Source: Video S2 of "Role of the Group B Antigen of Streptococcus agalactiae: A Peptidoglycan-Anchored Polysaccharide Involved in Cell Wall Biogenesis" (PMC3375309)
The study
S. agalactiae (Group B Streptococcus) is a Gram-positive coccus whose peptidoglycan carries a polysaccharide, the Group B antigen (GBC), of unknown function. The authors replaced gbcO, a gene predicted to encode the enzyme for the first step of GBC synthesis, with a kanamycin marker in strain NEM316, and compared the mutant with wild-type and complemented strains.

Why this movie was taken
It is part of the description of how the bacteria grow, divide and separate. It shows live ΔgbcO mutant bacteria at 37°C by light microscopy; a companion movie shows wild-type NEM316. Single greyscale panel, unlabelled, with a phase-contrast appearance; no fluorescent marker. Elapsed time is 6 hours over 350 frames, so about 1 min per frame if evenly spaced (the interval is not stated). No clock or scale bar is visible in the first and last frames; the growth medium or support and the magnification are not given.

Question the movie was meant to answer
How do individual mutant bacteria or groups of bacteria grow over time, and what arrangement do their descendants take?

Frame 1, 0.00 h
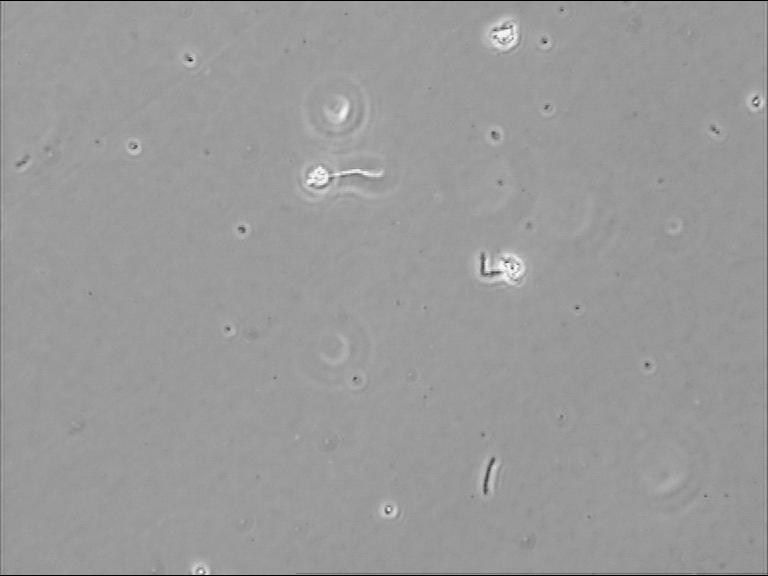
Each mutant bacterium is a coccus that enlarges by building new peptidoglycan at a midcell septum, then separates when hydrolases cut the shared wall. In wild-type streptococci, successive septa form in parallel planes, so sisters that stay attached make chains. The Group B antigen is anchored to that peptidoglycan. GbcO is predicted to start its synthesis, probably by loading the first sugar phosphate onto a lipid carrier in the membrane, so these cells should lack the polymer. The movie probes whether such a wall can still place septa in order and release daughters. Misplaced septa should turn chains into packed clumps, but failed separation can also give clumps: another streptococcus that lacks a separating hydrolase forms long chains and aggregates [PMC5393624]. Clumps alone will therefore not tell the two apart.

The population is sparse at the start, with open space for growth. Several compact, refractile, grainy bodies are probably clumps of mutant cocci already held together, since their granularity suggests many small units piled out of one plane. Small, isolated dark bodies may be single cocci or pairs, though some could be debris. Two clumps adjoin narrow extensions, one bent at a right angle, and a separate slender rod lies alone. These could be short chains, but no individual cocci are resolved in them, so only growth will show which objects are living cells.

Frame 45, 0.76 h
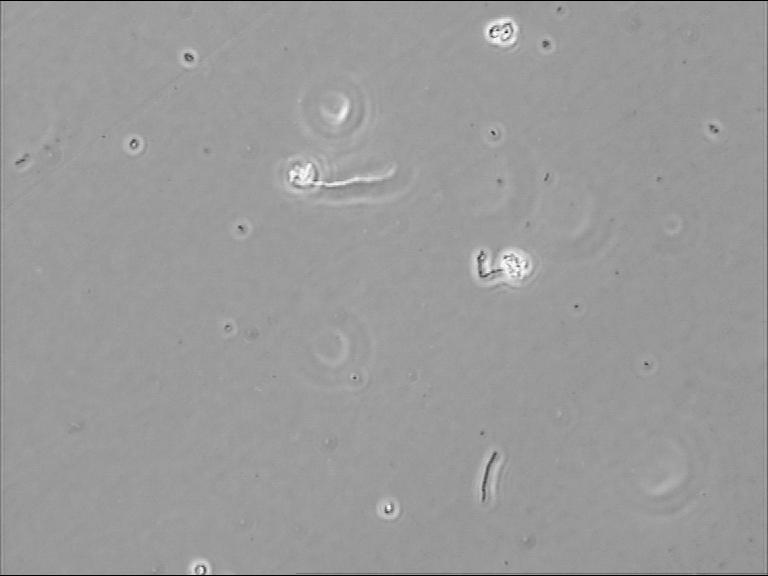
The bacteria in the slender forms are growing, and their new wall is being added mainly along one axis. The isolated rod-like form lengthens by roughly a third without obviously thickening. The straight extension beside one clump lengthens by 40 to 50%, its tip and the clump moving apart, which suggests growth pushes the clump along. This supports reading them as living chains: cocci keep placing septa in parallel planes and daughters stay attached. Individual cocci are still unresolved, so chaining is an inference.

The clump with the bent extension becomes modestly broader and grainier, probably because its cocci are dividing without dispersing. Its extension lengthens by roughly a fifth, gaining in both arms, and its free arm becomes knobbly, perhaps as cells enlarge or shift out of line. The swelling clump may also hide part of the extension, so its growth could be greater. The uppermost clump rearranges without expanding. Most small isolated bodies do not multiply, and some drift or leave, so many may be debris or non-growing cells. So far, losing gbcO has blocked neither growth nor ordered elongation.

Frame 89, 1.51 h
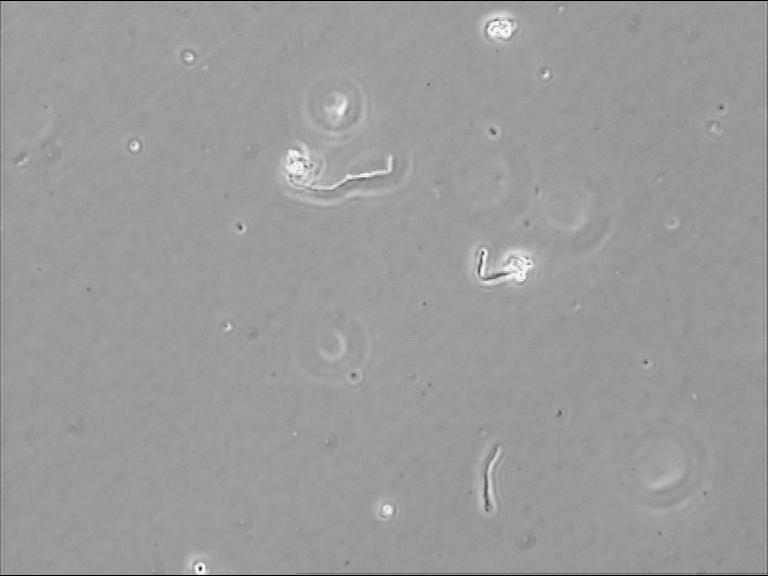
The mutant chains keep elongating and now buckle into straight segments joined at sharp angles. The isolated chain gains roughly another third in length and bends near one end without clearly thickening, so growth remains mainly axial. The long chain beside the clump lengthens and develops distinct kinks, while its clump shifts away and becomes lobed. A one-minute focus step at 0.96 h makes the kinks look more sudden than they were, since the tip already curved upward, but they deepen afterwards. Cells inserting wall along an attached chain would build compression, especially with a clump resisting at one end. Bending at discrete points suggests some junctions are weaker, perhaps where hydrolases have partly cut the septum; misoriented septa remain possible. No segment visibly detaches.

The right-angled chain lengthens along both arms but keeps its corner. Its earlier knobbliness was probably transient or focus-related, since the arms now look smooth. The focus step also makes clump texture hard to interpret. Most small isolated bodies still do not multiply.

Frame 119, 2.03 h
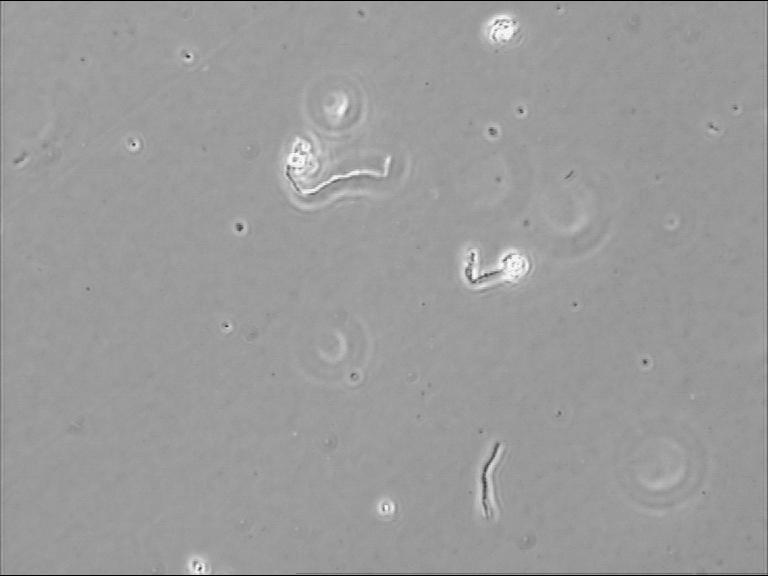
The mutant chains keep elongating, and they now take up the extra length by folding. In the long chain, the stretch next to the clump sags and sharpens into a new corner by about 1.8 h, then holds, while the far tip barely moves. With both ends apparently resisting, cells inserting septal wall along the chain probably push it sideways until a weak junction hinges. The isolated chain gains roughly 15% and bends more strongly near its middle, so an attached clump is not required for bending; drag or contact with the support may suffice.

The right-angled chain's arm toward its clump lengthens, pushing the corner outward. Its other arm turns irregular late on, perhaps from tight buckling or growth out of plane, though a misplaced septum cannot be excluded. The clumps rearrange, one into rounded lobes and the other into a compact ball, which could be coiled chains rather than randomly piled cocci. No daughters visibly separate from these chains.

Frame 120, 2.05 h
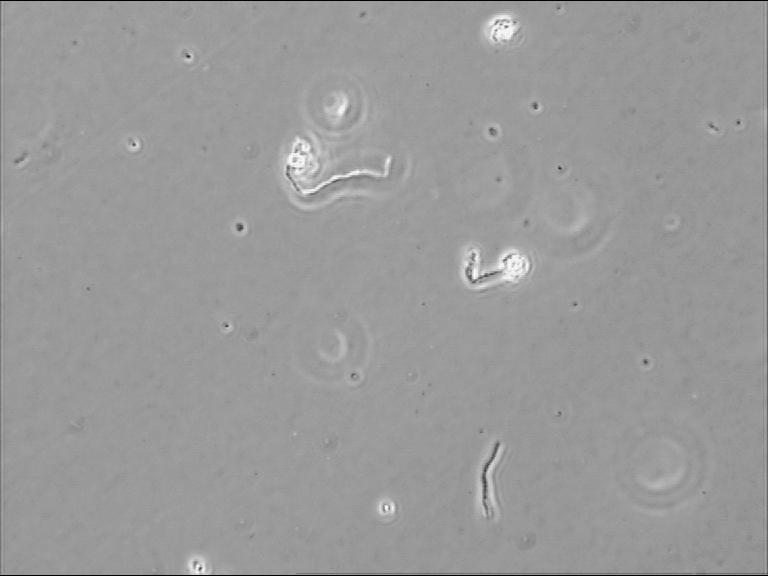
The chains did not visibly grow or bend over this minute, which fits their pace. By the earlier estimates, the isolated chain has roughly doubled in length over 2 h, so one minute should add only about half a percent, too little to see. That is slow for streptococci in rich broth, but without the medium or the wild-type movie it cannot be blamed on losing gbcO. The clumps and corners also hold still, so the chains are not flexing freely, consistent with the bends building up through growth.

Only small loose bodies move. Near the clump of the right-angled chain, a short rod-like body gives way to a compact dot slightly displaced from it. It is probably one short chain or pair tipping on end, though a different particle could have drifted in. Group B streptococci lack flagella, so such movement is probably Brownian motion or flow, not growth or separation of daughters.

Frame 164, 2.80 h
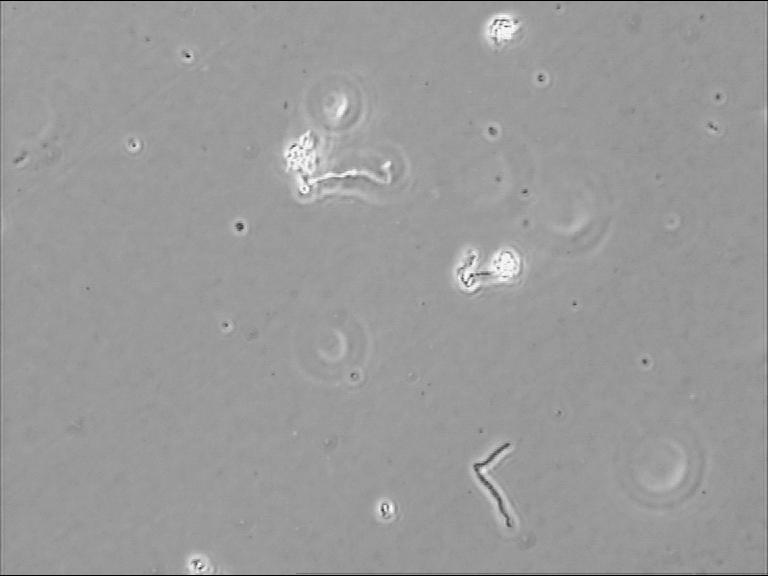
The mutant chains keep growing as attached cells and increasingly collapse into hinged, compact folds. The isolated chain gains roughly 40%, somewhat more than the 30% a two-hour doubling predicts, probably because its blurred lower end drops into focus and shows its full length. This steadily compounding growth suggests cells divide all along it. Its shallow bend snaps into a sharp hinge within about one minute, at 2.25 h, then closes slowly toward a right angle. That jump is too fast for cells to grow round the corner, so one junction probably yielded to stored strain, perhaps because its septum was partly cut. This argues against a misplaced septum as the main cause of this bend, and the two arms remain joined.

The long chain's corner near its clump becomes a rounded knot by about 2.4 h as the connecting stretch shortens, while the far tip hardly advances and the clump broadens. The right-angled chain's corner also curls into a compact mass as its clump moves closer. Growth is apparently being packed into folds or loops, supporting coiled chains as the source of clumps, although cell order inside them remains unresolved.

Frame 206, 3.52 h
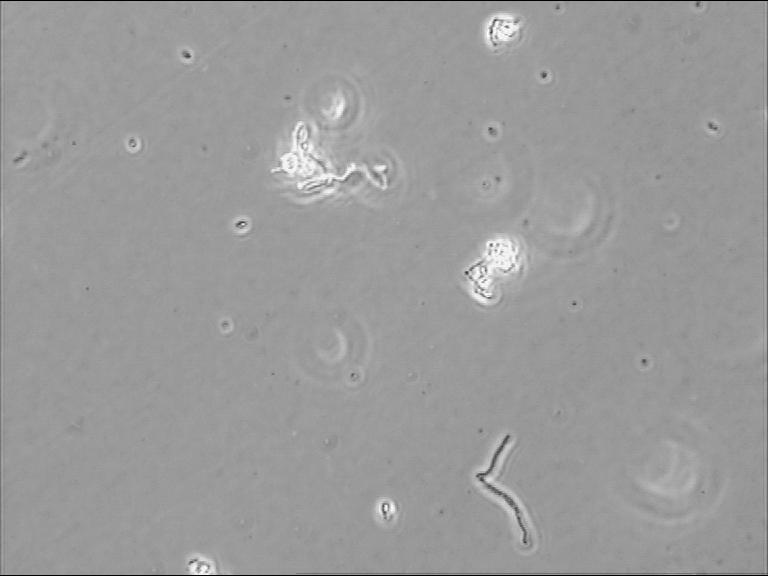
The mutant bacteria keep growing as joined chains, and stored strain is released through folding rather than separation. Both arms of the isolated chain lengthen by roughly a quarter, as expected if cells divide all along it; this remains close to a two-hour doubling. Its long arm bows and its bend reopens somewhat, so the earlier closing was not one-way. The junction probably acts as a flexible but still attached hinge.

The formerly right-angled chain folds against its clump within about two minutes, at 3.01 to 3.04 h, after slowly tightening, then largely holds. Growth cannot make so abrupt a turn; probably a strained junction yielded, and contact or adhesion then held the pieces together.

In the long chain, the knot draws out into a narrow hairpin while the stretch beyond it zigzags and the tip folds. The adjoining clump extends a loop and later a short side projection. These strands strengthen the case that clumps contain folded chains, although septal planes remain unresolved.

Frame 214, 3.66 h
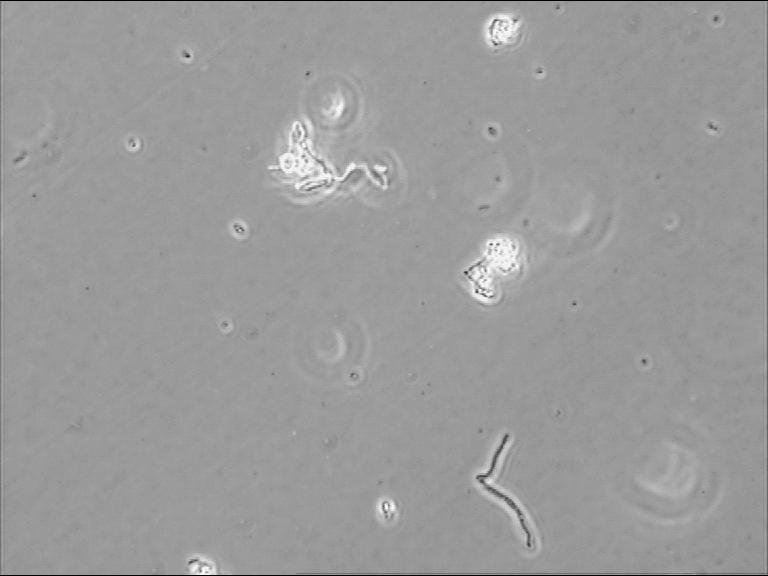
The mutant chains only creep forward over these eight or so minutes, and no hinge snaps or daughters separate. The isolated chain's long arm gains about 3 to 4%, its free tip edging outward while the corner holds. A two-hour doubling predicts about 5%, so wall insertion probably continues at its earlier pace; the short arm's change is too small to judge. In the long chain, the hairpin and zigzag keep their shape while the clump beside the loop fills slightly, perhaps as growing strands press together. The folded chain stays against its clump, consistent with contact or adhesion holding it.

Between the two clumps, a short rod-like body alternates between rod and dot as it turns and wanders beside a nearly stationary particle. This strengthens the earlier view that such bodies are pairs or short chains tumbling passively. It also suggests fluid surrounds the bacteria, so the large chains and clumps probably stay put through settling or adhesion rather than confinement in a gel.

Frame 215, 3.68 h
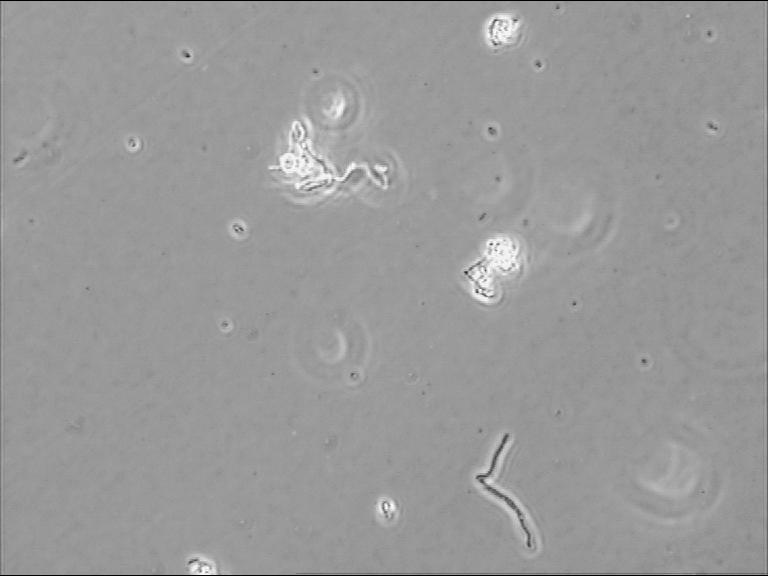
The large chains and clumps show no measurable growth, folding or separation over this minute. At a two-hour doubling, the isolated chain should lengthen by only about half a percent, too little to detect, so its stillness does not mean that wall synthesis has stopped. Its hinge, the long chain's hairpin and zigzag, and the folded chain against its clump all hold their angles, so these attached cells are not flexing noticeably from minute to minute.

The short rod-like body between the clumps swings from nearly crosswise to oblique and shifts by about its own length toward the folded chain's clump, without clearly changing length. Such a turn fits passive tumbling of a pair or very short chain in fluid, though its cells remain unresolved. Nothing shows it coming off a larger chain, so it is not evidence of daughter release.

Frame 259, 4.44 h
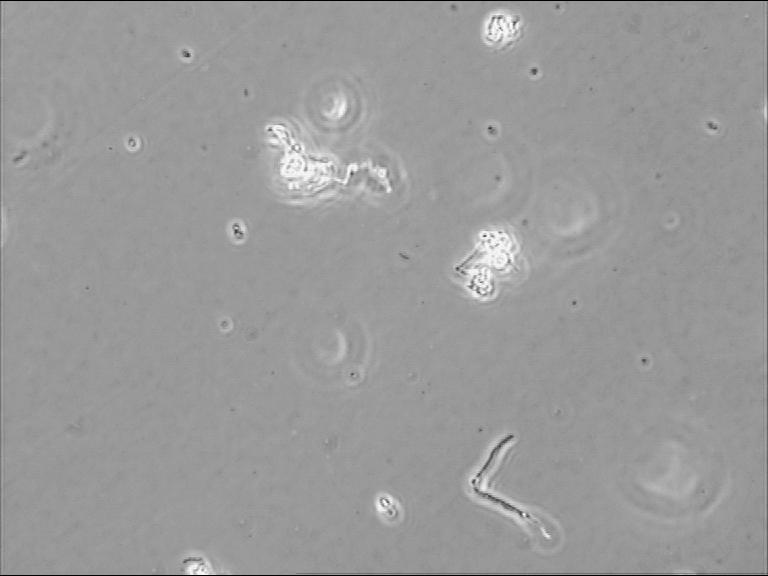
The mutant chains keep growing while attached, and they now fold out of the plane as well as within it. The isolated chain's short arm gains roughly a fifth, somewhat under the 30% that a two-hour doubling predicts. Its long arm seems to gain little, but from about 4.0 h a new kink forms and the stretch beyond it turns bright and blurred. That end is probably tilting out of focus, which hides length, so slower growth cannot be inferred.

In the folded chain, the straight strand bridging to its clump lengthens by about a third, mostly around 4.0 h, as a two-hour doubling predicts, and the two masses stay linked. Growing cells probably push the fold open, so contact does not lock it shut as I suggested earlier.

In the long chain, the clump's side projection shortens and fades between about 3.9 and 4.2 h, its loop leans over, the hairpin merges into the clump, and the zigzag crumples into tighter bends. Coiling strands would explain this packing, though the projection may only have tilted out of view. No daughters visibly detach.

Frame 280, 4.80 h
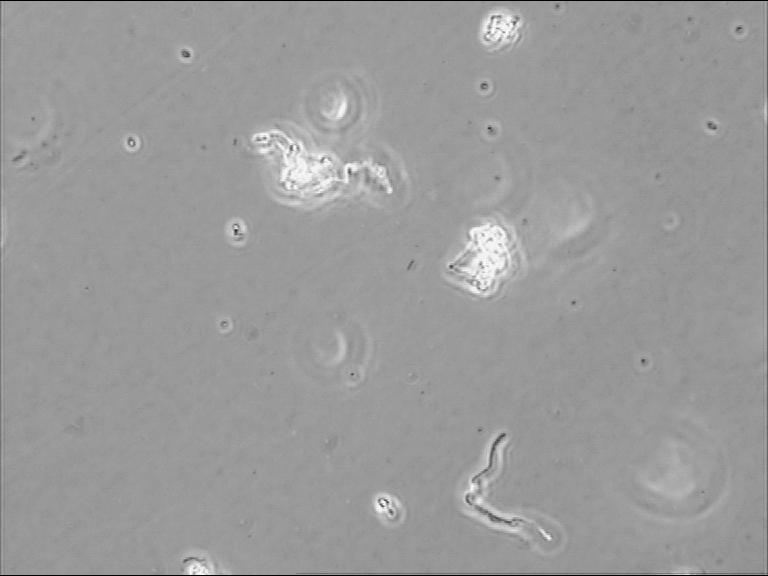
The mutant bacteria keep growing without separating, and their chains buckle at more junctions, partly in sudden steps. The isolated chain gains roughly 10% along its visible path, close to the 13% that a two-hour doubling predicts. From about 4.56 h its short arm bends and the old corner splits into two closely spaced hinges. At 4.80 h, within one minute, the short arm drops back toward the corner and the long arm kinks open between its corner and out-of-focus end. Compression from cells inserting wall between resisting ends probably built up until a junction or surface contact gave way. That the long arm still lengthens remains uncertain, because its tilt hides part of it.

In the folded chain, the two masses swing together between about 4.75 and 4.80 h and then look like one. Closure within minutes is too fast for growth to fill the gap, so strands probably moved over one another. The strand at its side remains as a loop. The long chain's clump grows denser, and its loop arches farther out, mostly by 4.61 h, while the zigzag largely holds. Folding strands are thus probably building the clumps, though cell order inside is unresolved. The small rod only tumbles, without clear growth.

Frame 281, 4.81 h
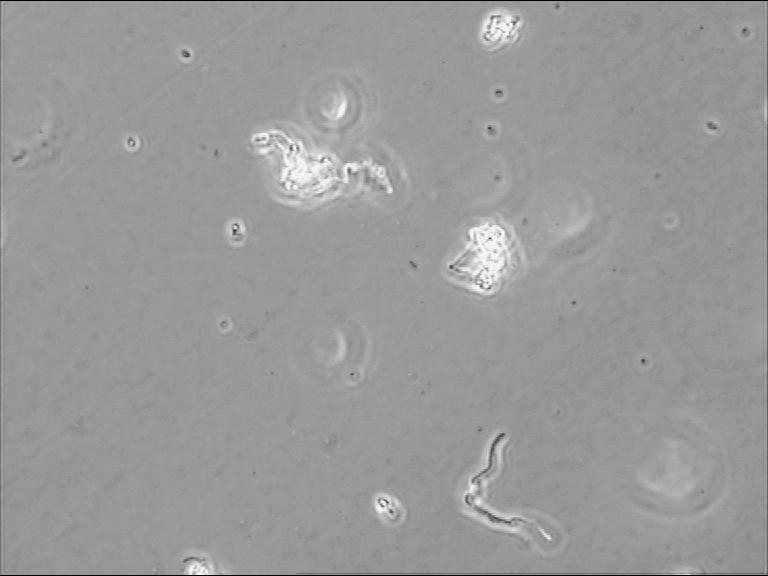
The attached mutant chains show no measurable growth or break over this minute, but the folded chain's mass is still resettling. At the two-hour doubling estimated earlier, the isolated chain would gain only about half a percent, so its unchanged length says nothing against continued wall synthesis. Its paired hinges and tilted end hold, as do the long chain's arch and zigzag. The folded chain's side loop keeps its sharp apex, while the mass beside it rearranges: its bright overlap shrinks and its lower part shows a sharper outline. The other chains do not change in the same way, so focus alone is unlikely; strands that have just swung together are probably still sliding. This is not evidence of division.

The short rod between the clumps swings through roughly a right angle with little displacement and no gain in length. A small round body above the folded chain drifts by about its own width or more, while its close neighbour stays put. This difference suggests that some small bodies are free in fluid and others are stuck to the surface, rather than all being carried by a common flow. None visibly leaves a chain, so this is not daughter release.

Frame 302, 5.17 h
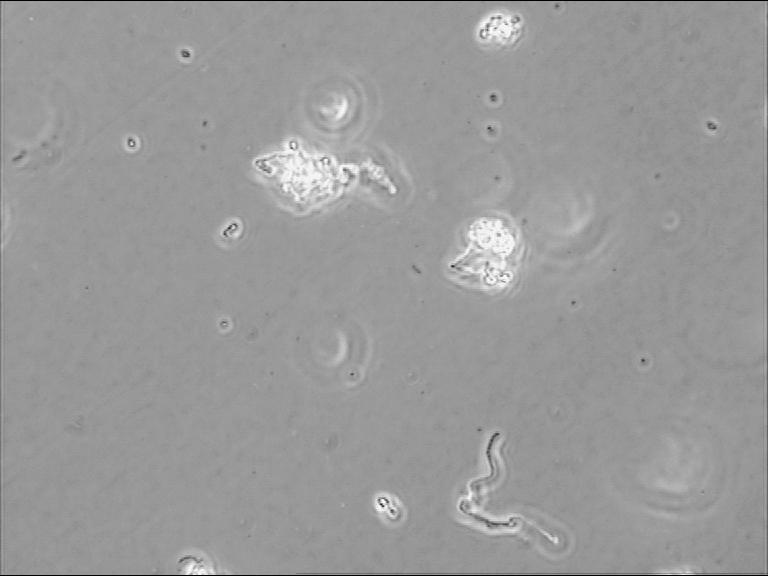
The mutant bacteria keep growing attached, and their folded masses reorganise in abrupt steps rather than shedding daughters. The long chain's arch holds until about 5.12 h, then drops against its clump within about one minute, by 5.14 h. A drop this quick is too fast for growth alone, so a strained junction or a surface contact probably gave way. Its zigzag stays linked.

The folded chain's mass opens into two lobes, mostly at 5.05 to 5.07 h, with curled strands showing in the smaller one. The side loop still bridges them, so this looks like unfolding, not separation. Opening this fast suggests that the lobes had only been lying against each other.

The isolated chain's long arm gains roughly 10%, near the 13% a two-hour doubling predicts, although tilt keeps this uncertain. Its middle kink tightens toward a small loop and its short arm curves more, consistent with continued compression. Such loops could seed new clumps without misplaced septa, though septal planes remain unresolved.

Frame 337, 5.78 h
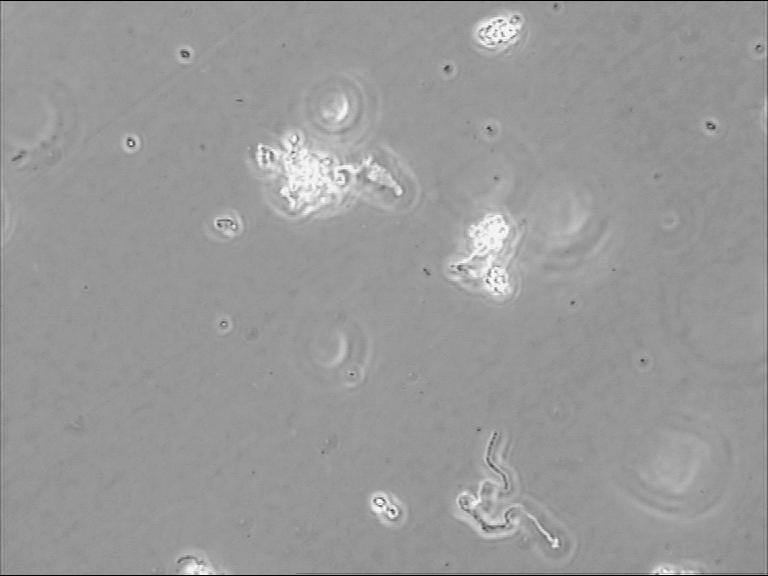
The mutant bacteria keep packing their attached progeny into coils, and the folded chain now shows this directly. Its smaller lobe displays two ring-like loops at 5.28 h and until about 5.57 h, then tightens into a grainy ball by 5.67 h. A strand still bridges it to the larger lobe. Coiling of an attached chain can therefore produce a compact, clump-like mass without requiring misplaced septa, although septal planes remain unresolved.

The isolated chain's middle bulges further into a faint, out-of-focus loop, while its two ends barely move, as expected if cells still add wall between resisting ends. Its short arm folds gradually rather than springing straight: the curve near its free end sharpens into a corner, turning about 40 degrees at 5.17 h and about 60 by 5.6 h. From about 5.7 h the far segment sharpens within a few minutes, probably because it tilts back toward focus. Faint beading along the short arm may reflect its cocci. The loop probably still joins both arms, but blur prevents excluding a break.

The long chain's folded arch shortens into a compact side lobe, mostly after 5.5 h, while its tip advances slightly. No daughters clearly separate.

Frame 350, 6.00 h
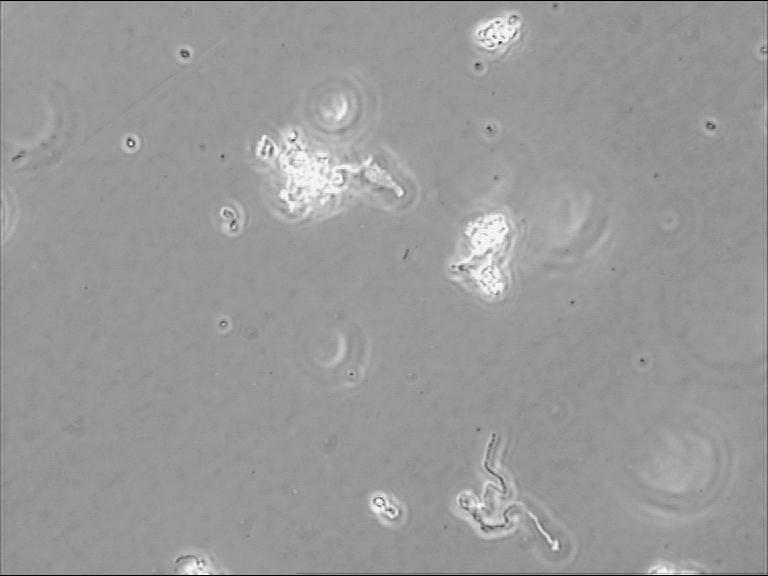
The mutant bacteria end the movie still attached, packing their growth into folds. The folded chain's smaller lobe broadens and shifts beneath the larger one, mostly after 5.88 h, while a narrow gap crossed by a strand remains and the side loop stays. The lobes are therefore linked but not fused, and the shift probably reflects refolding plus growth.

In the isolated chain, the middle loop comes into focus as a zigzag strand that appears to run into the short arm, making the break I could not exclude at 5.78 h less likely. The strand meets the short arm in a tight hairpin, consistent with continued compression, while the corner nearer the free end no longer sharpens; focus changes hide any length gain. The long chain and its clump barely change, and the small rod only tumbles.

Across six hours, these cells elongate as joined chains that hinge and coil into clumps, with no clear daughter release. Axial growth suggests largely parallel septa, but individual septa are unresolved. In the companion wild-type movie, chains also bend but some break within minutes into separate short chains, so losing gbcO probably impairs separation, although septum placement stays open.

